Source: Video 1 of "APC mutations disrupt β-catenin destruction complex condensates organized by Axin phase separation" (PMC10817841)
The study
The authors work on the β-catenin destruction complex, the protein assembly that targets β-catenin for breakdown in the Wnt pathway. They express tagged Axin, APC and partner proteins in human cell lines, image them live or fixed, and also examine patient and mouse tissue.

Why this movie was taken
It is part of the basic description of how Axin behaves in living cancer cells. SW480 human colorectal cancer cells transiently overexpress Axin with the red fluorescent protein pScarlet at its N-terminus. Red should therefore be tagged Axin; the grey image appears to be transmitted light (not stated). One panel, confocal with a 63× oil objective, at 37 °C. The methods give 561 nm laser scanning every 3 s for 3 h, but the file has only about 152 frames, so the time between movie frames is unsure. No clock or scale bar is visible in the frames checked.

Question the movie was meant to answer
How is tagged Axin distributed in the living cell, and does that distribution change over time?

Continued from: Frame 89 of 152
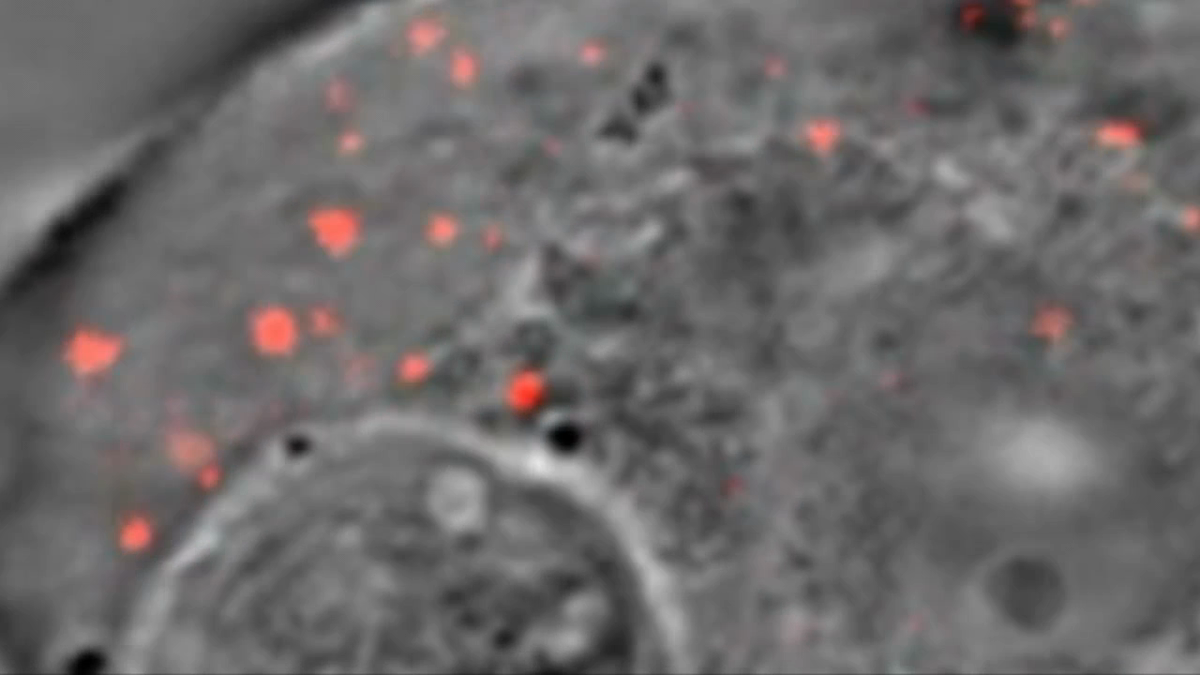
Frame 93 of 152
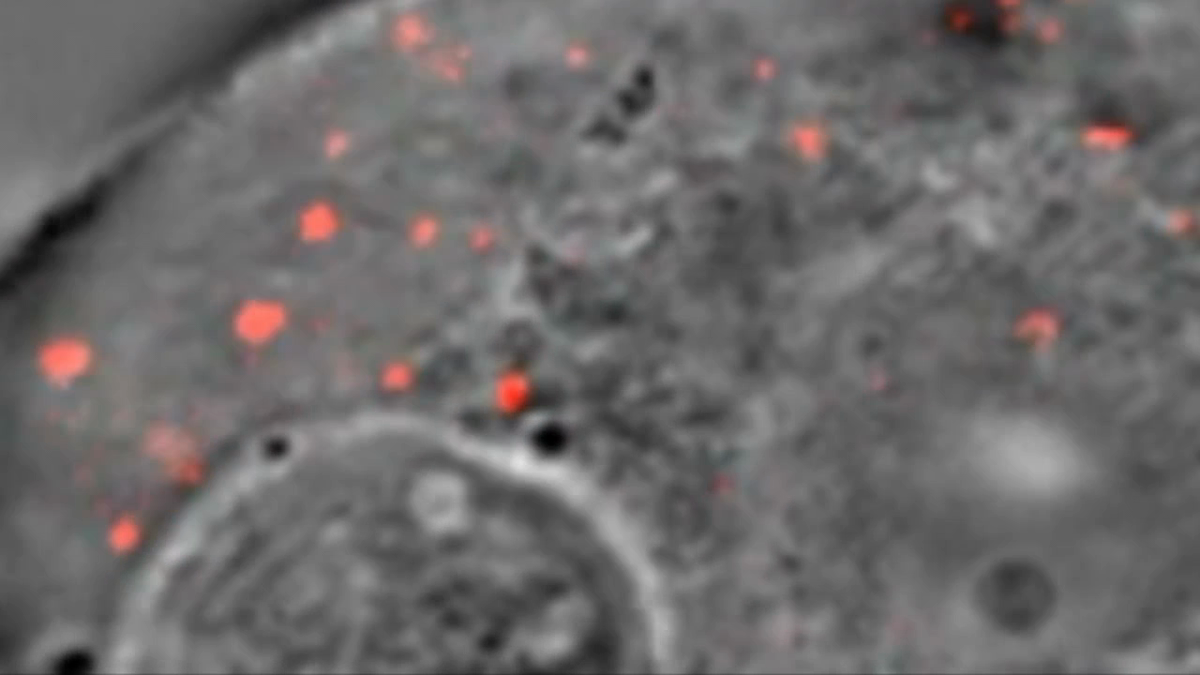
The larger of the two big Axin assemblies loses its satellite again, but uptake is less convincing this time. The satellite, loose at frame 89, tightens and brightens by frame 91. At frame 92 it is gone, leaving only a faint speck, while the large body is elongated toward its former place. The sequence resembles that at frame 84, yet the body grows by only a tenth, about half of what taking in the whole satellite should add. Partial fusion through DIX contacts or dispersal of the satellite are both possible; no bridge is seen and the gap closes in one step. The satellite's recovery beforehand weakens my suggestion that the large body had kept some of its Axin.

The other big body shrinks at frame 92 without an obvious recipient, perhaps through Axin loss or a shift in depth. Beside the rounded compartment, the compact spot softens and becomes continuous with the haze from frame 90, so the two no longer stay separate. Near the upper membrane, two neighbouring puncta loosen into specks by frame 91 and a faint one disappears by frame 92. Loosening and apparent fusion thus continue side by side.

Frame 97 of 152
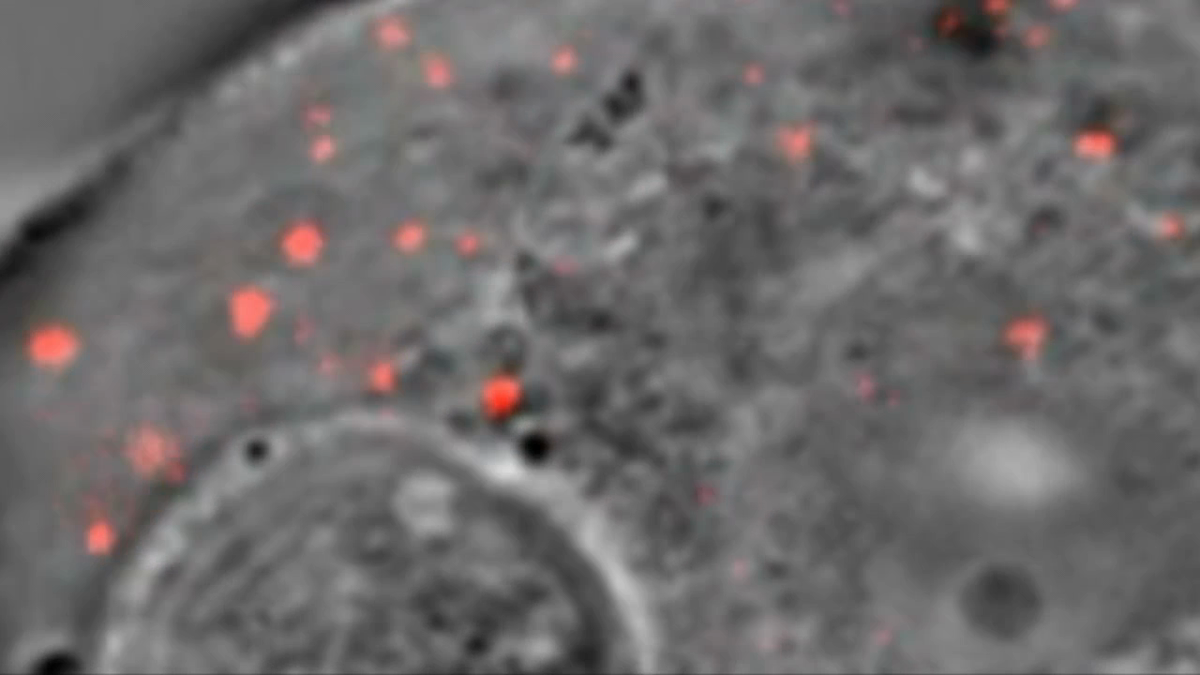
The larger Axin assembly does not keep the size expected if it had absorbed its satellite. It stays stretched toward the satellite's former place at frame 94, becomes compact at frame 95 and is then smaller than before the apparent uptake, and broadens and tapers from frame 96. No satellite is released this time, unlike at frame 86, but faint specks linger between it and the small punctum by the rounded compartment, so the satellite may have dispersed. The other big body, much smaller at frame 94, is round and nearly full again by frame 95 without a visible donor. That favours a depth shift over Axin loss at frame 92. The two bodies approach in separate steps (frames 94 and 96) but stay apart.

Beside the rounded compartment, the haze gathers into a rounder, still speckled cloud as its compact spot fades, perhaps by local redistribution. The elongated body across the granular cytoplasm shortens, consistent with slow relaxation. Near the upper membrane, a loose cluster tightens into a punctum, and another punctum gains a faint neighbour at frame 95, showing that condensation continues there too.

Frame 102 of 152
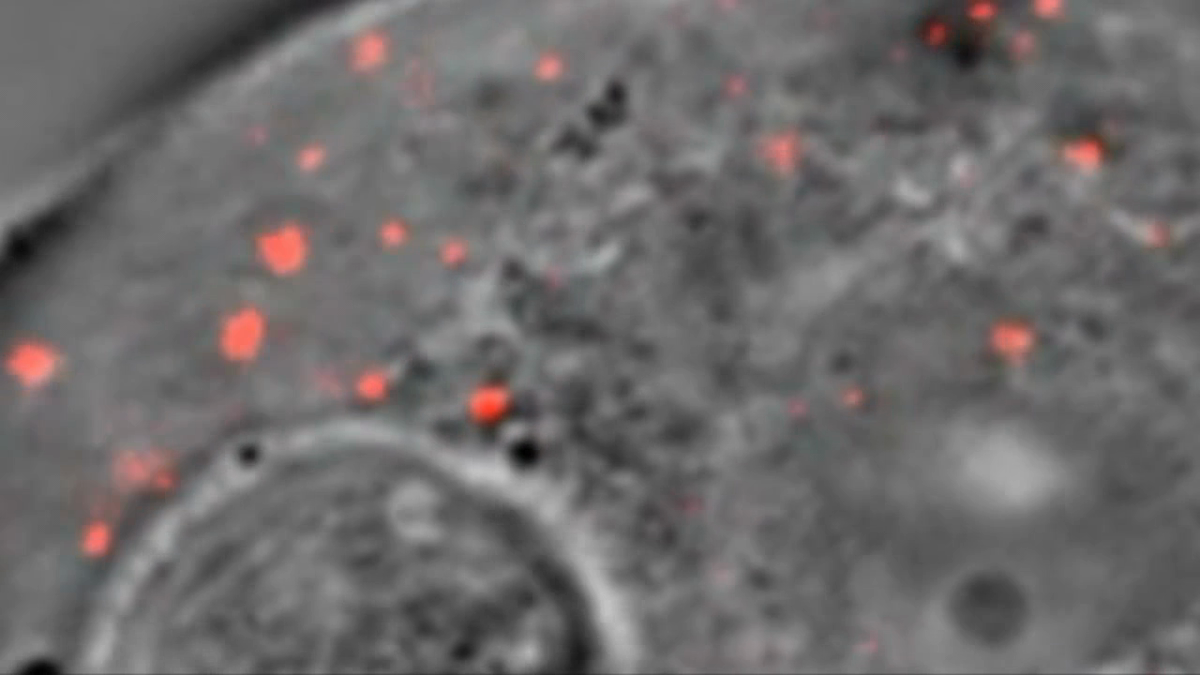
The two large Axin assemblies keep approaching and withdrawing without contact. They draw together at frame 98, though still most of a body's width apart, withdraw at frame 99, then edge closer by frame 102, as both look larger. With no visible donor, this growth is more likely a depth shift than recruitment. Faint specks left where the satellite disappeared still come and go, so its complete fusion remains unproven.

Elsewhere growth is steadier. Beside the pale inclusion of the rounded compartment beyond the granular cytoplasm, a body that was a small curved patch around frame 90 has about doubled in area by frame 102 while hardly moving, so it probably recruits Axin or rises into focus slowly.

The elongated body across the granular cytoplasm stretches into two lobes at frames 98–100, then becomes compact at frame 101 and stays so. This corrects my suggestion of slow relaxation: its parts probably remain loosely linked by reversible DIX contacts, or overlap in depth.

Near the upper membrane, one punctum loosens into faint specks that do not regroup, while its neighbour loosens and then recondenses by frame 102. Beside the other rounded compartment, the speckled cloud persists without condensing, showing that loose Axin can outlast many changes nearby.

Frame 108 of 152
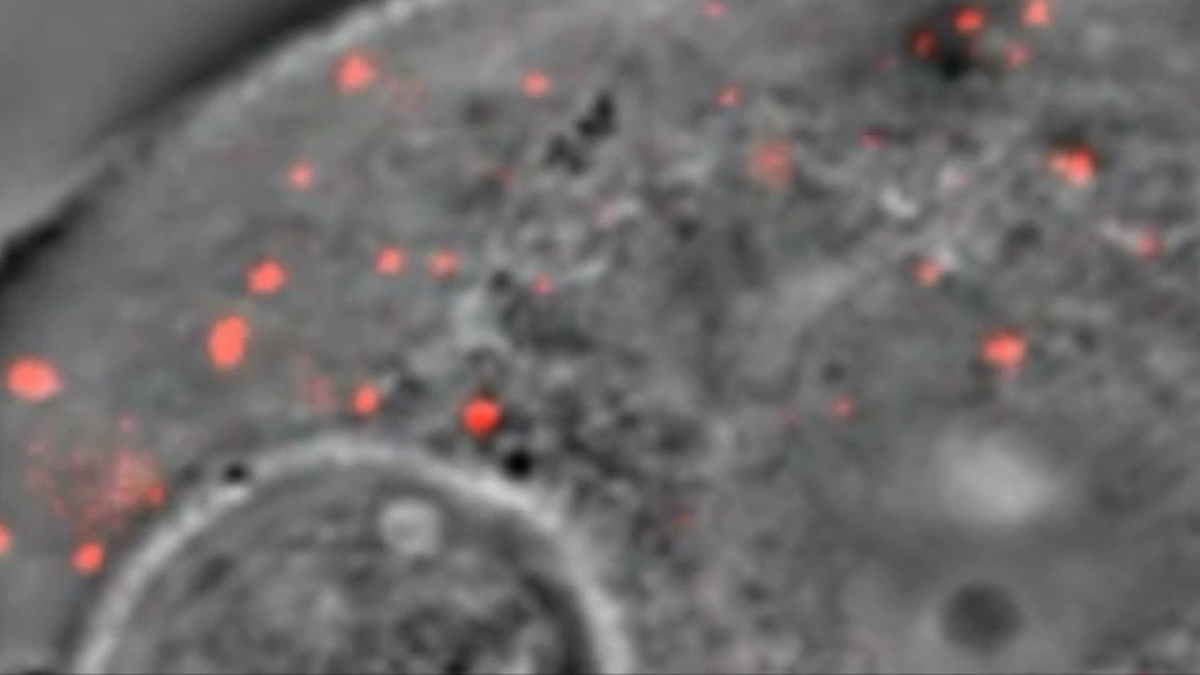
Axin in the loose cloud beside the rounded compartment disperses further instead of condensing. The cloud broadens from frame 106 and by frame 108 is a wide scatter of fine specks, while the compact punctum just below it and the edge body stay bright. Weak DIX contacts giving way locally would explain this, but the blurred edge of a body at another depth could look similar. Some refocusing is likely at frame 108, when the inclusion inside the rounded compartment also looks sharper and larger.

That caution applies to the two large bodies. They become rounder at frame 103, come closer at frame 105 while still well apart, and withdraw at frame 106. At frame 108 the upper one abruptly shrinks and sits closer to its partner, which does not clearly grow, so transfer of Axin is unsupported.

A new punctum appears by frame 106 at the inner border of the granular cytoplasm and persists, through local assembly or arrival in focus, and the recondensed body near the upper membrane keeps growing. In contrast, the bright punctum that has long marked the upper border of the granular cytoplasm is turning into a haze. The faint specks left by the satellite remain a loose patch beside the small punctum, without being absorbed.

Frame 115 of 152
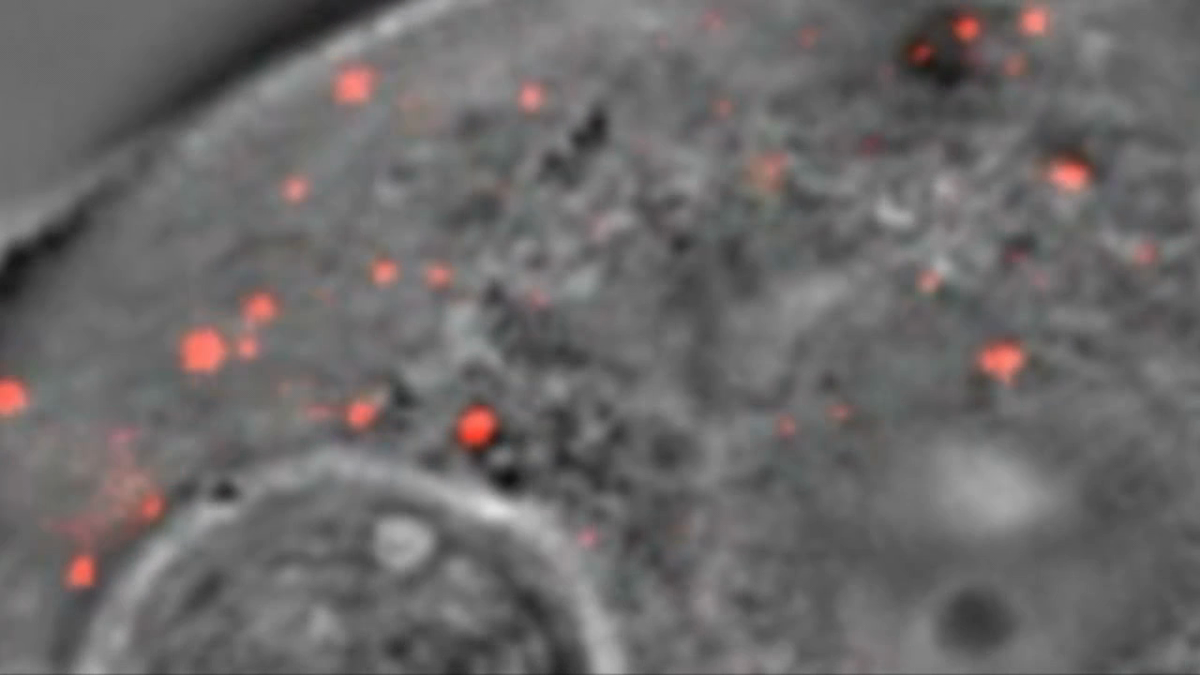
The large Axin assemblies loosen and recondense while a small newcomer joins the pair in the smooth cytoplasm. The edge body, compact through frame 110, becomes a ragged speckled cloud at frame 111; by frame 112 a compact body is back slightly farther out, now partly beyond the field of view. Reversible DIX contacts could allow this, but brief vertical movement remains possible.

The upper large body fades abruptly at frame 111, regains part of its size and stays smaller than before. Its partner also shrinks at frame 111 and only returns to its former size by frame 114, so direct transfer of Axin between them is unsupported and a shared depth shift is more likely. They come within a third of a body's width at frame 113, yet remain separate. A punctum appears inward of them at frame 113; at frame 114 it is gone and a similar one sits between the two, perhaps the same assembly after a rapid step. It is not absorbed by frame 115.

The border punctum of the granular cytoplasm keeps fading. Beside the rounded compartment, the scatter thins on its outer side, leaving haze and a denser spot near the compartment border. Axin there is partly lost or redistributed, with no full recondensation.

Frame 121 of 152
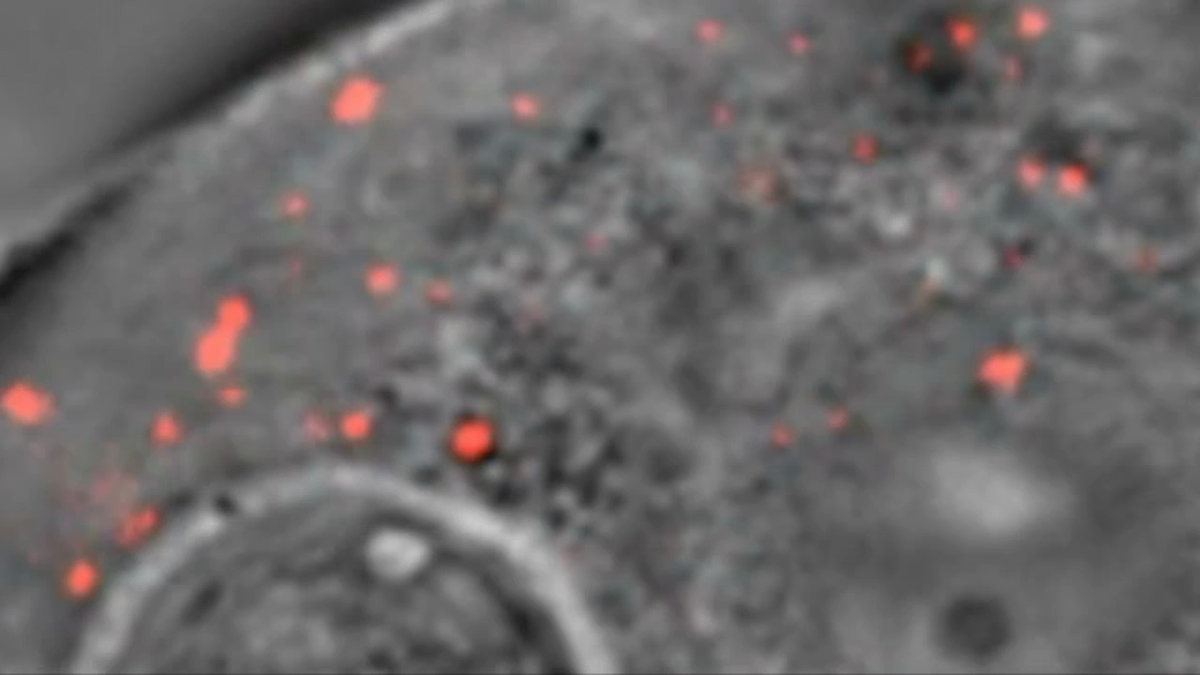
An Axin assembly near the upper membrane grows fast while the two large bodies in the smooth cytoplasm make their closest contact yet. The upper-membrane assembly enlarges by about two thirds between frames 115 and 121 and rounds into one of the cell's biggest bodies. No neighbour is seen to merge with it, though specks and puncta nearby have faded, so it may draw Axin from dispersed molecules or smaller assemblies, or rise into focus.

In the pair, the smaller body enlarges at frame 117 as they lie side by side. They touch at frame 118 (frame 119 repeats that image) and part at frame 120, with their combined area unchanged, so nothing indicates loss or much overlap in depth. At frame 121 they form a continuous, elongated body with a thick waist, unlike the earlier notched doublet. DIX-mediated fusion may be starting, but their history of separating means that it must persist to count. The small newcomer stays unabsorbed beneath them.

Across the granular cytoplasm, the elongated body stretches at frame 117 and is two separate puncta from frame 118, undoing the joining seen at frame 74. Beside the rounded compartment, the haze remains sparse while its border spot becomes denser, and a new punctum appears nearby at frame 121.

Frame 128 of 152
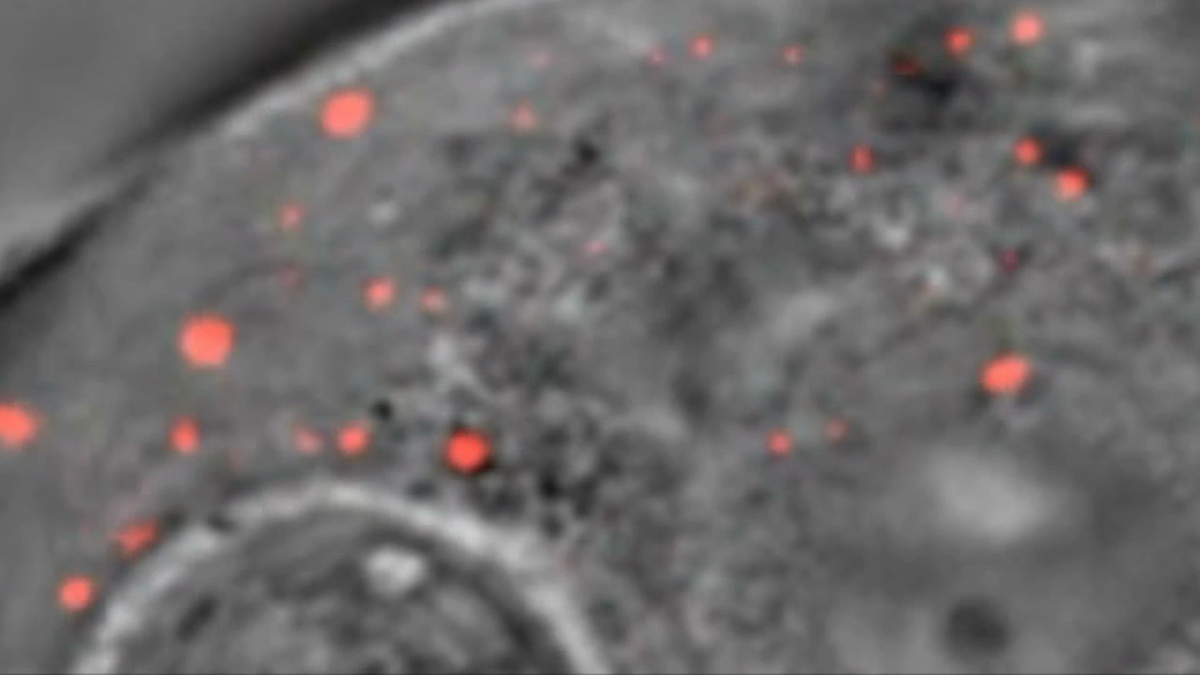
The two large Axin assemblies in the smooth cytoplasm now appear to fuse, and this contact lasts. The waisted body shortens to a shallow-notched doublet by frame 122, is a smooth oval by frame 125, and rounds up by frame 128 into one body larger than either partner. Its outline area falls by about a fifth, close to what two spheres of these sizes would show on merging at constant volume. Loss of the notch followed by rounding is what a viscous liquid does under surface tension, with exchangeable DIX contacts letting Axin rearrange. This is the movie's strongest evidence for fusion, so my view that these bodies only touched no longer holds for them.

The small newcomer lies apart from the fused body at frame 127 and is lost by frame 128. The fused body is a tenth larger then, but swings of that size occur without a donor, so uptake is unproven. The edge body loosens into a mesh at frame 122 while a nearby punctum disappears; both are compact again by frame 124. Such synchrony favours a regional depth shift over independent disassembly. Near the upper membrane the enlarged body keeps its size, while the former bright punctum at the upper border of the granular cytoplasm has almost vanished. Beside the rounded compartment, the haze nearly vanishes and its border spot loosens.

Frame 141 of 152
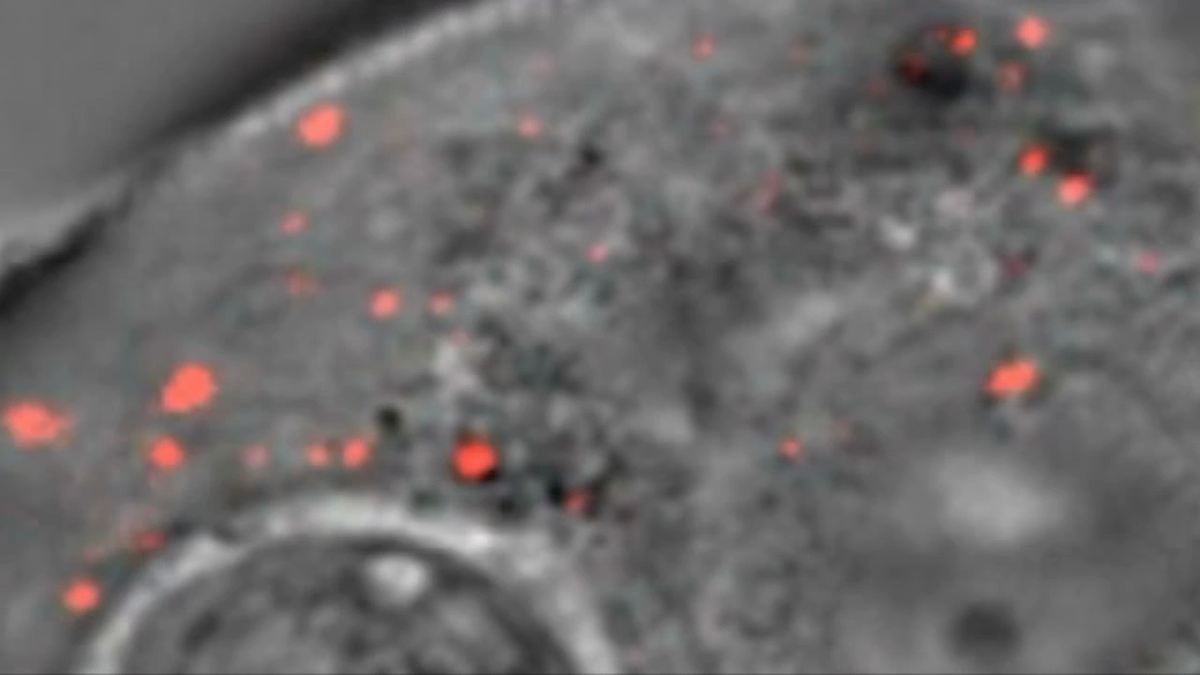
The fused Axin assembly stays one body while its shape keeps changing. Round at frame 128, it is a wide oval at frame 129, roughly triangular at frame 131, pear-shaped at frames 132–134 and modestly elongated from frame 136 to frame 141. The deep notch of the earlier contacts does not return, and the outline area keeps fluctuating around the value expected for the two bodies merged. One lobe lying over the other would hardly give so large a profile, so the fusion seen by frame 128 holds, although roundness did not. Soft, cohesive material that is pulled or squeezed by the surrounding cytoplasm fits this best; slow mixing inside a gel-like body could contribute. The assembly moves toward the small punctum beneath it, which becomes rounder and brighter but is not absorbed.

The neighbouring large body farther out breaks into specks at frame 135 and is dense again by frame 136, while the others stay bright. This fits a brief, local depth shift at least as well as dispersal and recondensation. Beside the rounded compartment, the border spot loosens into a faint speckled streak. A new punctum persists among the dark granules from about frame 135, while one along the upper granular border, bright at frame 131, is lost by frame 132.

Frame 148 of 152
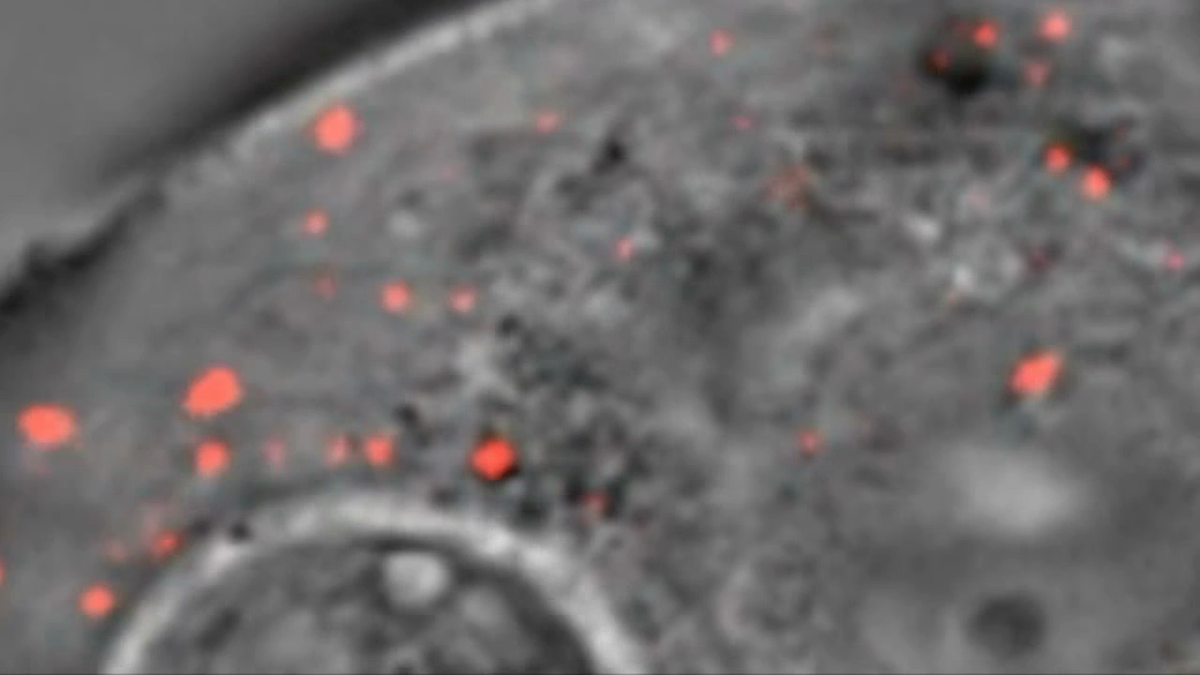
The fused Axin assembly holds together as one body and is now probably relaxing. It draws out a tapered tail toward the small punctum beneath it by frames 142–143. At frame 145 the tail is longest, while that punctum gives way to faint specks, some lying near the tip. By frame 146 the punctum is compact again and the tail shortens, leaving an oval by frame 148. Axin could have been exchanged briefly across this gap through DIX contacts, but the punctum's full recovery argues against uptake, and a local depth shift could also dim it. The absence of any notch strengthens the case for lasting fusion, with slow, gel-like rounding.

The neighbouring large body farther out loosens into a broken ring of specks at frame 142 and is dense again by frame 143, then becomes a smooth oval. So rapid a return suits brief movement through focus at least as well as disassembly. Beside the rounded compartment, a denser spot and renewed haze coexist at frame 148, so loose and condensed Axin persist together there.

